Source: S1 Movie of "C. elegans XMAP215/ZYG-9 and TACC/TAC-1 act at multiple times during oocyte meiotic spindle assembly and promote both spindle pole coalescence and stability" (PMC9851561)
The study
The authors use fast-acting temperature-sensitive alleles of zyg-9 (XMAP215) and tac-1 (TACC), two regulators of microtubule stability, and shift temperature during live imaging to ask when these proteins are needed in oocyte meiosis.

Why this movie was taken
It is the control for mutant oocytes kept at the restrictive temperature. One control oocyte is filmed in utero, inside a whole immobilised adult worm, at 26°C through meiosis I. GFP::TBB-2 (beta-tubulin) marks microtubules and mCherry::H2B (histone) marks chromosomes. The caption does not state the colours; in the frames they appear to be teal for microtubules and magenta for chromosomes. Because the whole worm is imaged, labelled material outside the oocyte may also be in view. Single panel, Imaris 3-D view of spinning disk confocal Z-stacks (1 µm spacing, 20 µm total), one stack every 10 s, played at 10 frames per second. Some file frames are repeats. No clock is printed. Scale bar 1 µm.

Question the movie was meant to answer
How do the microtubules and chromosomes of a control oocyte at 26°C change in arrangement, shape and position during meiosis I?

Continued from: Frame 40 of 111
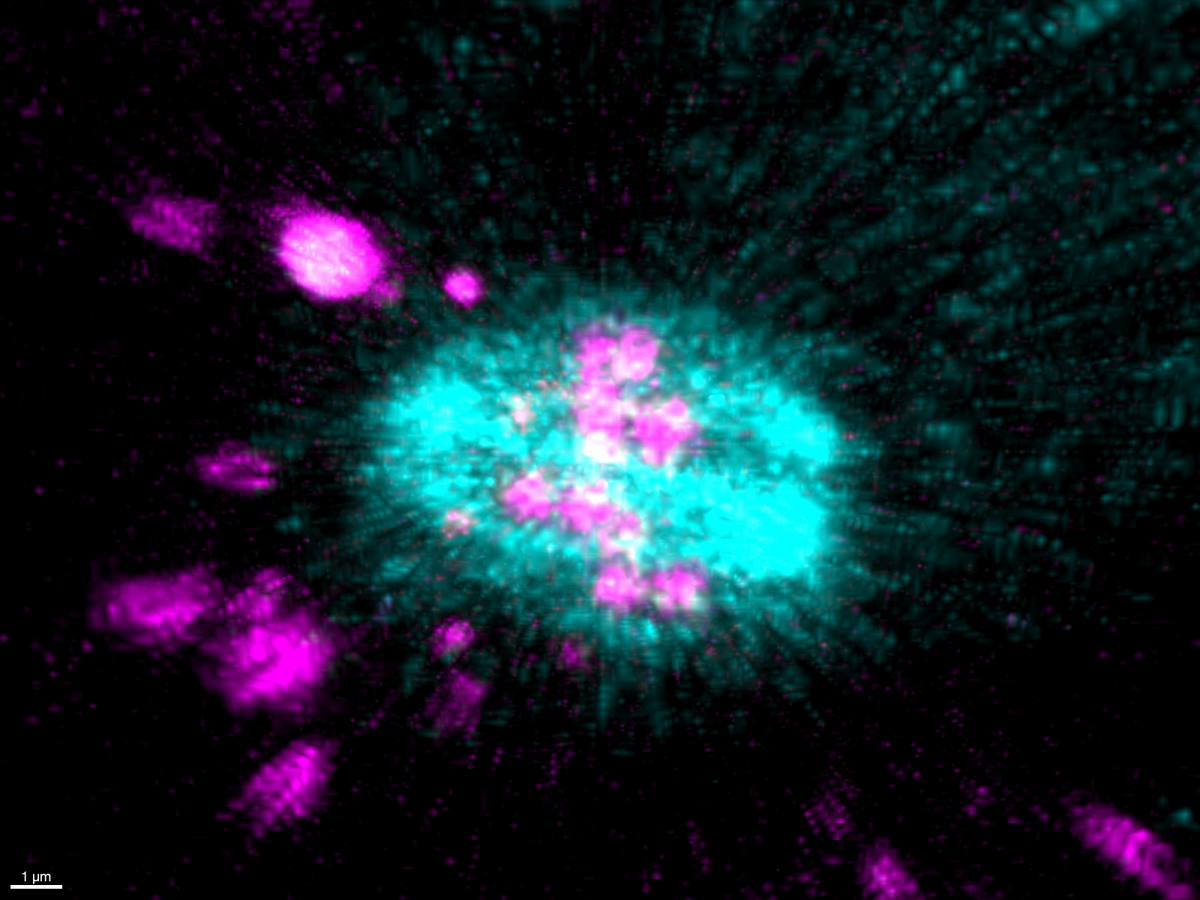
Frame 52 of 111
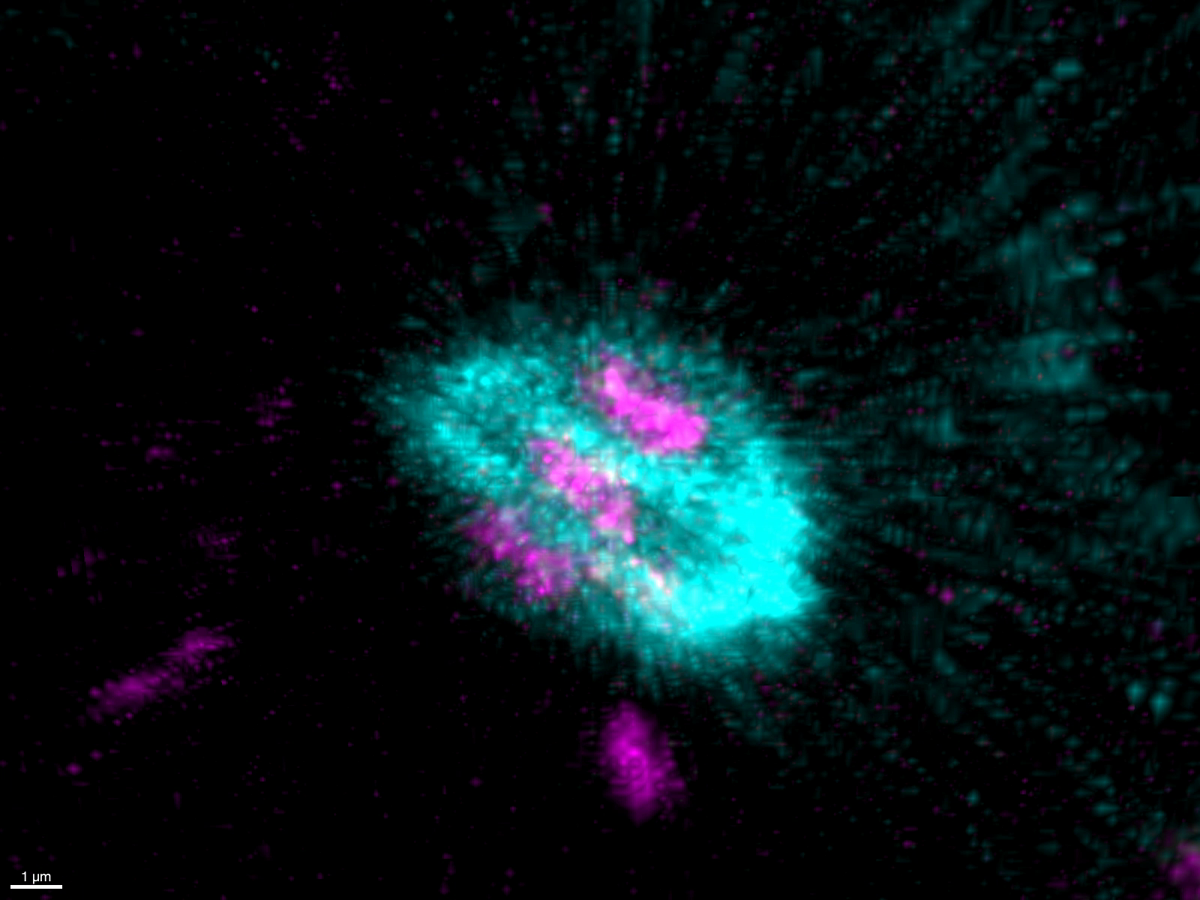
The oocyte has now formed a recognisable bipolar spindle and is bringing its bivalents into a metaphase-like arrangement. The two patches at the brighter end quickly become one broad wedge, which supports my reading of them as unmerged minus-end foci. The opposite pole persists but stays weaker, and its final dimming comes as the outside nuclei fade or leave view, so depth may contribute.

The bivalents first tighten from a staggered column into a band between the poles, then resolve as roughly parallel bars about 2 µm long, pointing along the spindle. Homologs probably now face opposite poles. Tubulin runs between the bars, matching the lateral bundles that flank chromosomes in earlier work. One fainter bivalent appears nearer the brighter pole, so alignment may be incomplete or seen obliquely.

The spindle remains about 9–10 µm long, with neither sustained shortening nor anaphase separation. Its 20–30° tilt could be whole-oocyte movement rather than cortical rotation.

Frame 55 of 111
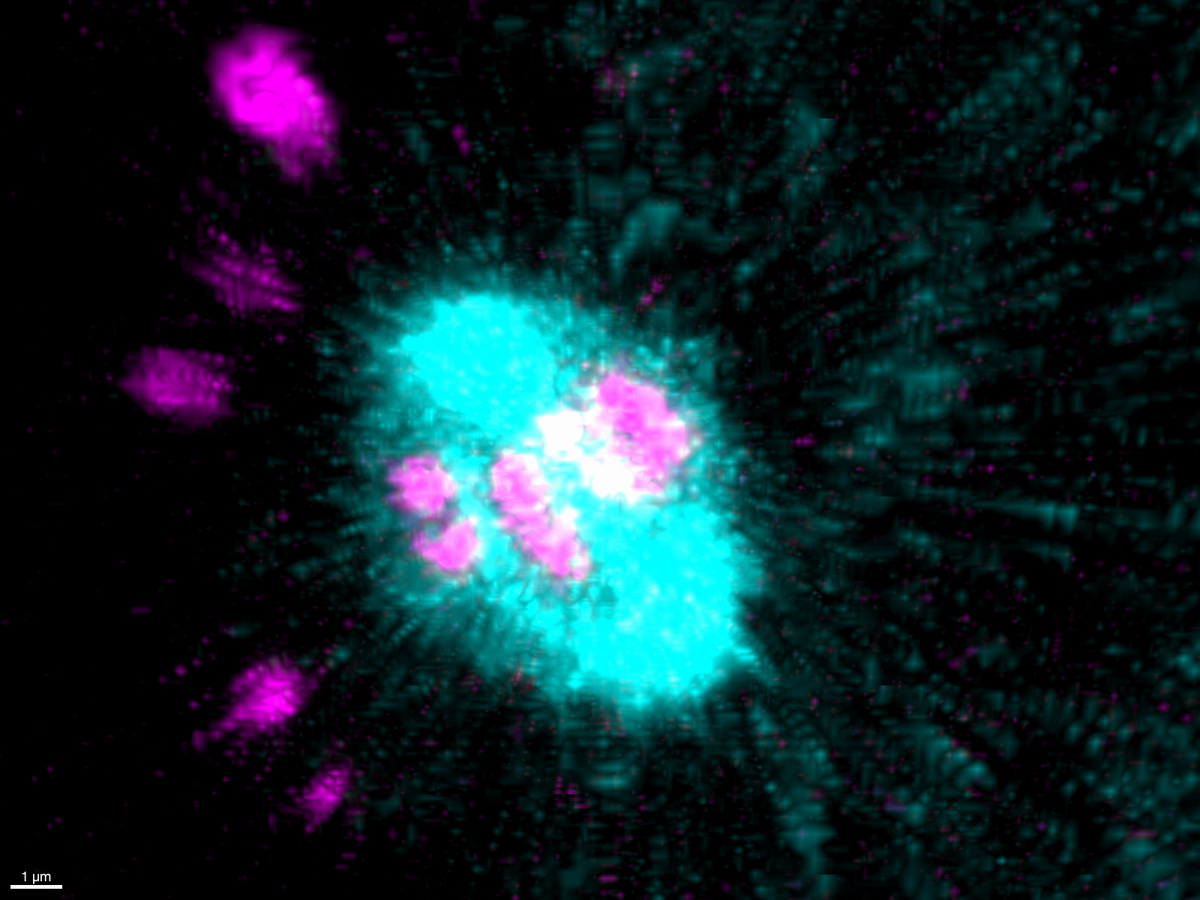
The oocyte now has a bipolar metaphase-like spindle, with dense microtubule poles on either side of a band of bivalents. The formerly weak pole brightens first, then both poles become intense within about 20 s. Histone signal also rises and other nuclei come into view, so a change in depth or position probably explains much of the brightening, rather than a burst of polymerisation. The pole inequality I described earlier was therefore probably at least partly optical.

The bivalents lie across the spindle's middle, over about 5 µm. The outermost has two lobes about 1.3 µm apart, roughly along the spindle, supporting homologs facing opposite poles, and the central one is still a bar with its lobes joined. The faint histone signal near one pole is no longer distinct; its bivalent may have aligned or be hidden.

The spindle stays about 9–10 µm long while tilting another 15–20°. Without shortening or a visible cortex, this could still be whole-oocyte movement, and the paired lobes are not anaphase.

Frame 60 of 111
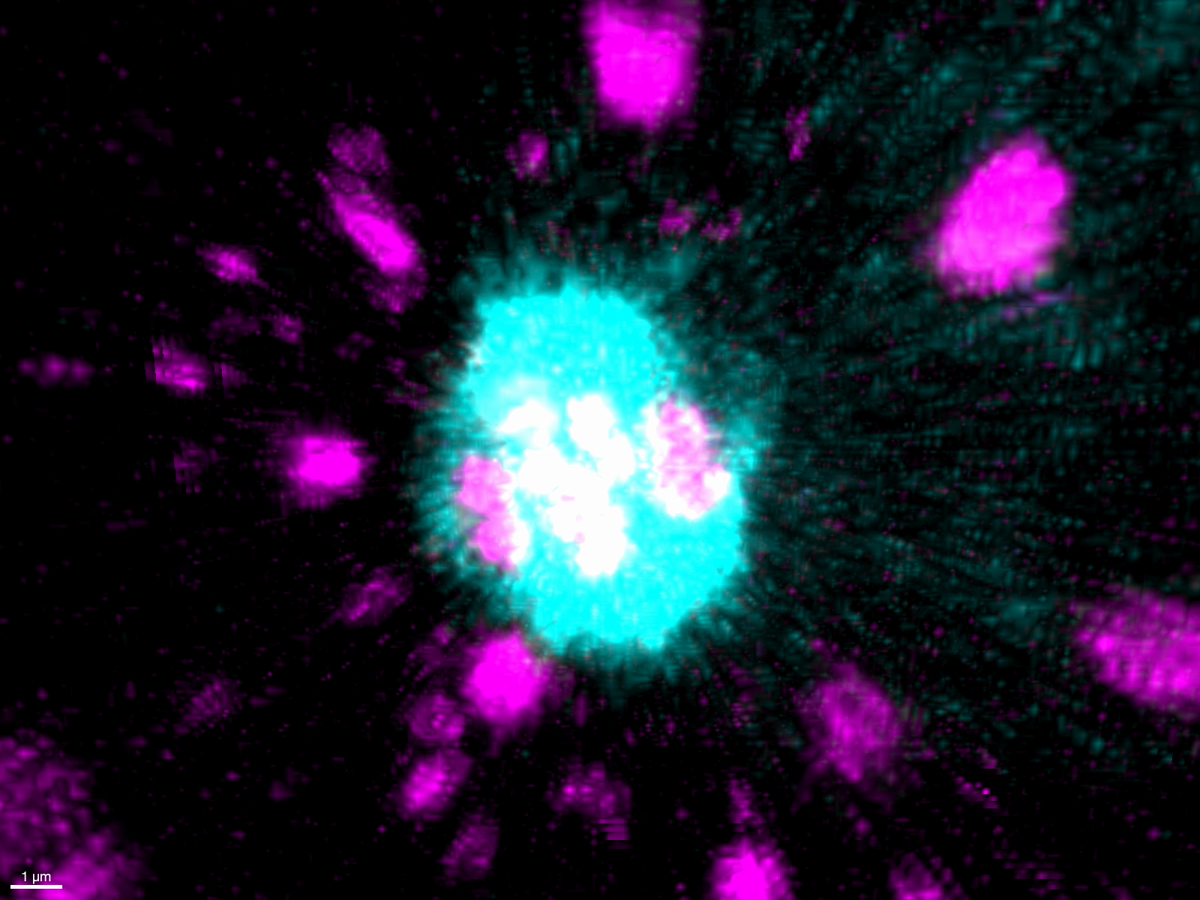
The oocyte's metaphase spindle is becoming shorter and rounder, which may be the start of the shortening that, in earlier work, precedes anaphase along with rotation to stand perpendicular to the cortex [PMC7571700]. Its pole-to-pole length drops from about 10 to 8 µm within about 40 s, with a large part of that in the last 10 s, and its broad poles now press up against the chromosome band. However, outside nuclei enter and shift by micrometres at the same time, so a spindle tilting in depth, or another squeeze of the oocyte, could also foreshorten it. Only persistence will tell.

The homologs have not begun to separate. The bivalent at one edge keeps its two lobes just over 1 µm apart, still along the spindle, and the opposite edge bivalent also shows two touching lobes. The central bivalents overlap more with each other and with tubulin, as expected if the view or packing changed. Histone signal that briefly covers one pole and then moves beyond it is probably an outside nucleus, not a stray chromosome.

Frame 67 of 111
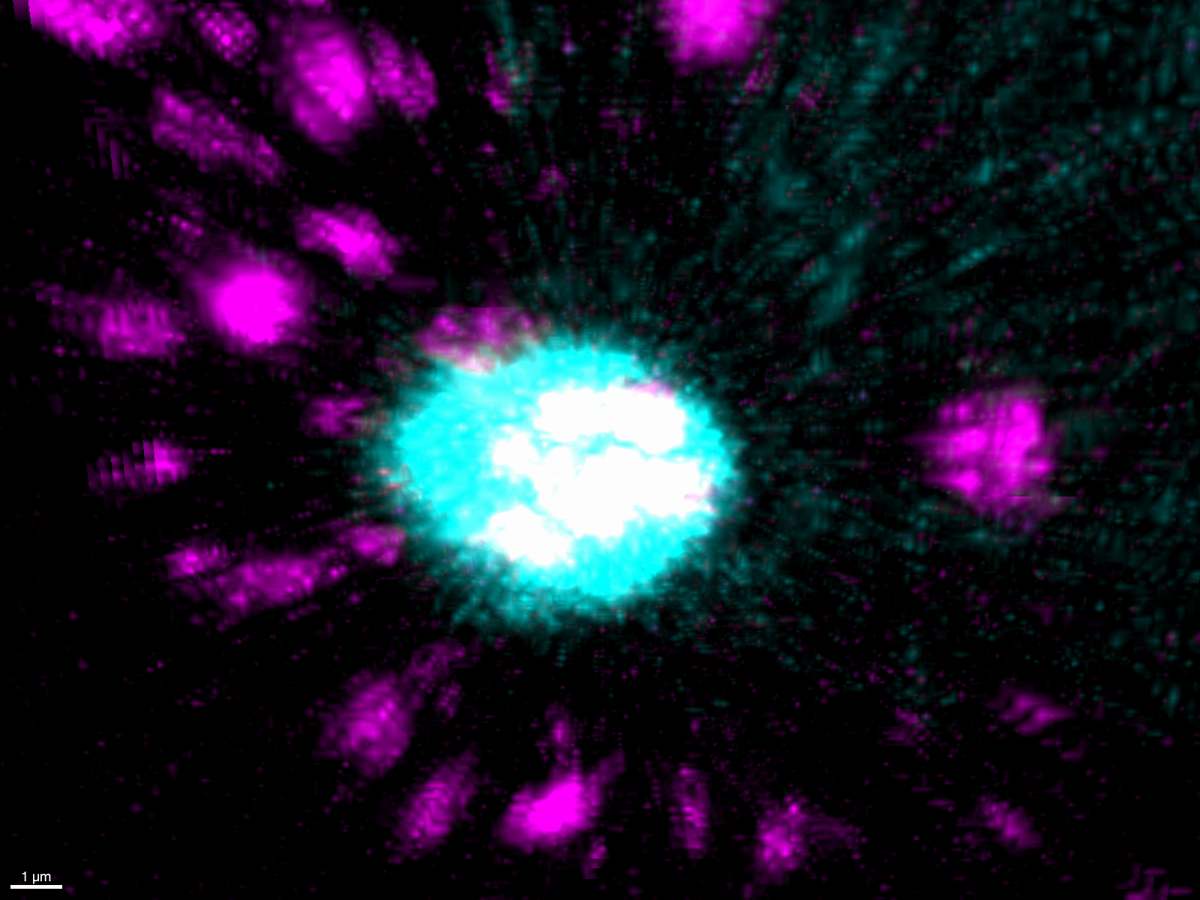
The oocyte's spindle keeps shortening and turns, which makes true shortening more likely and fits the rotation that precedes anaphase in earlier work [PMC7571700]. It holds its old axis for about 20 s, then over the next 40 s passes through intermediate angles and a nearly round stage about 6 µm across, ending about 60° from where it began and about 7 by 5.5 µm. The bivalents turn with it: those that lay as paired lobes along the old axis now lie as parallel bars close to the new one. During the round phase about six histone masses stand apart, either six bivalents seen obliquely or the lobes of fewer, as expected if part of the swing is through depth.

Most small histone bodies, probably sperm and somatic nuclei, stay to one side, while the diffuse tubulin opposite, probably oocyte cytoplasm, also keeps its place. The spindle has therefore turned relative to its surroundings, from roughly parallel to the presumed cell edge toward pointing at it. The outside nuclei shift by micrometres and may turn by about 15°, so movement of the oocyte probably supplies only part of the swing.

The bivalents now overlap toward one end, with a thicker tubulin cap at the other. They have not split into two sets, so anaphase isn't evident.

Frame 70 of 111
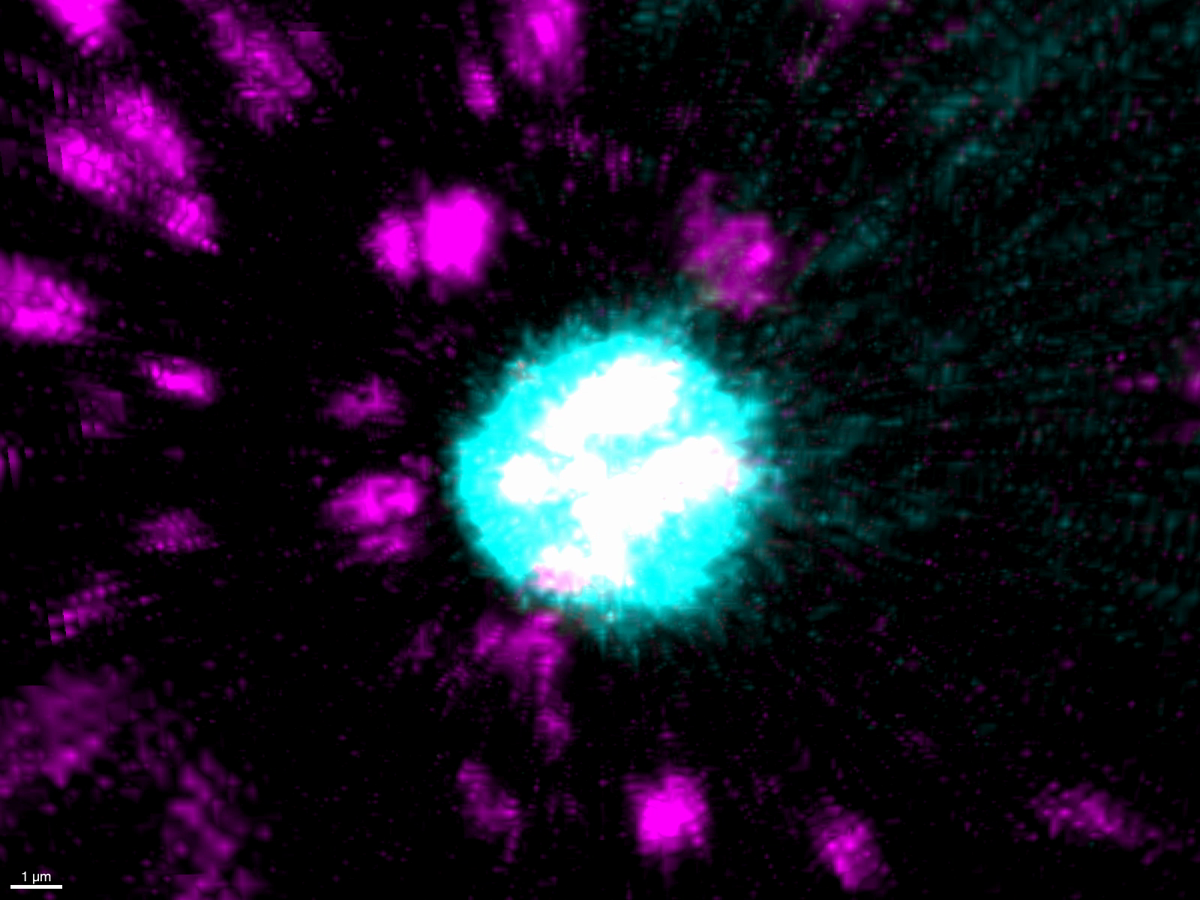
The oocyte's spindle keeps its new orientation while becoming nearly round. Its outline goes from roughly 7 by 5.5 µm to about 6 µm across within 10 s, so the outline no longer shows an axis, but the bivalents still do. They remain elongated, parallel bars, lying close to the direction they took when the spindle turned and shifting only about another 20°. In metaphase C. elegans oocytes, bivalents lie along the spindle axis [PMC10329006], so a short, broad spindle seen from the side explains the round shape better than a view down its axis. The nuclei outside shift by a few micrometres, and some of the small extra turn may be oocyte movement.

The bivalents no longer crowd toward one end. They spread across the disc as about four overlapping bars or masses spanning 4.5–5 µm, with microtubules between and around them. The spindle is now barely longer than the chromosome mass, so its poles must be very short, as expected late in shortening. The bars have not divided into two facing sets, so the homologs have not visibly separated and anaphase remains unproven.

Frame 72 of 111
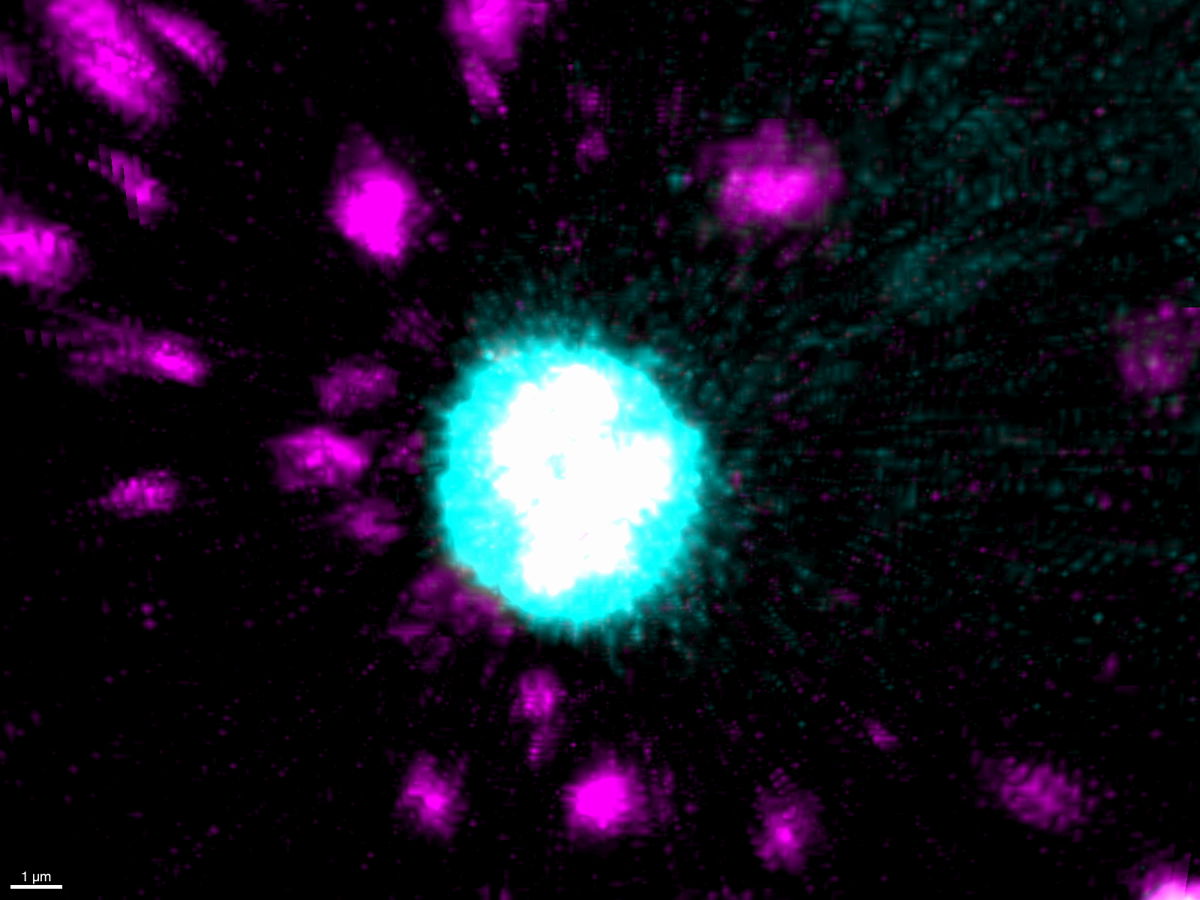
The oocyte is packing its bivalents more tightly inside the compact spindle. Over about 20 s the parallel bars close up and merge into one lobed cluster, which shrinks from about 4.7 by 3.7 to 4.2 by 3.1 µm. The tubulin outline shrinks less, from about 6.3 by 5.7 to 6 by 5.3 µm, leaving a more continuous rim of microtubules around the chromosomes.

In other C. elegans oocytes, the metaphase plate becomes progressively more compact sideways and appears to follow spindle compaction passively [PMC10329006], so real packing is plausible. A small tilt that overlaps the bivalents in projection would look the same, however, and saturated signal may hide narrow gaps, so how much of the merging is real is uncertain. In the first of these steps the bars still lie near the axis they took earlier; once merged, they no longer show an axis.

Two chromosome sets are not visible, and any separation behind the overlap would be hidden, so anaphase is still unproven.

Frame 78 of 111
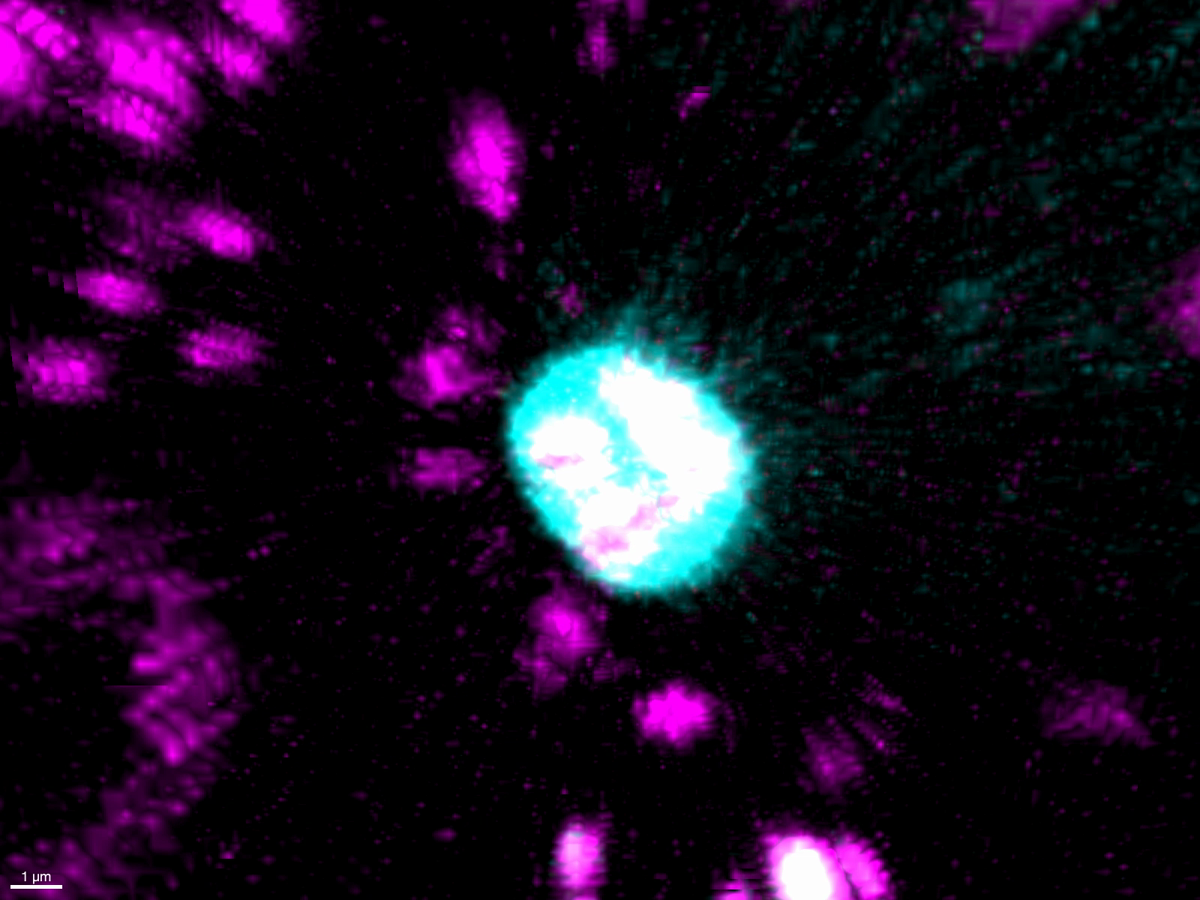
The oocyte may be starting to separate its homologs, the first sign in this movie that looks like anaphase. The merged chromosome cluster opens over about 50 s: narrow gaps return, three masses become distinct, then, in the latest step, an elongated mass on one side faces two smaller masses across a band of tubulin. Their centres are about 2 µm apart. The spindle has shrunk to roughly 5 µm and is slightly wider than it is long along this separation axis, with chromosomes near its edges. In other work, the C. elegans oocyte spindle shortens during anaphase A as chromosomes move toward its poles, and homologs are pulled and stretched just before they part [PMC10775986].

The separation axis points from the surrounding nuclei toward the diffuse tubulin, probably oocyte cytoplasm, as expected for a spindle perpendicular to the cortex. It also lies close to the direction of the elongated bivalents after the spindle turned, which supports both the rotation and a true parting of homologs. However, the smaller masses are unequal, one nearly touches the large mass, and outside nuclei still move, so a tilted view of unseparated bivalents remains possible. Widening of this gap would confirm anaphase.

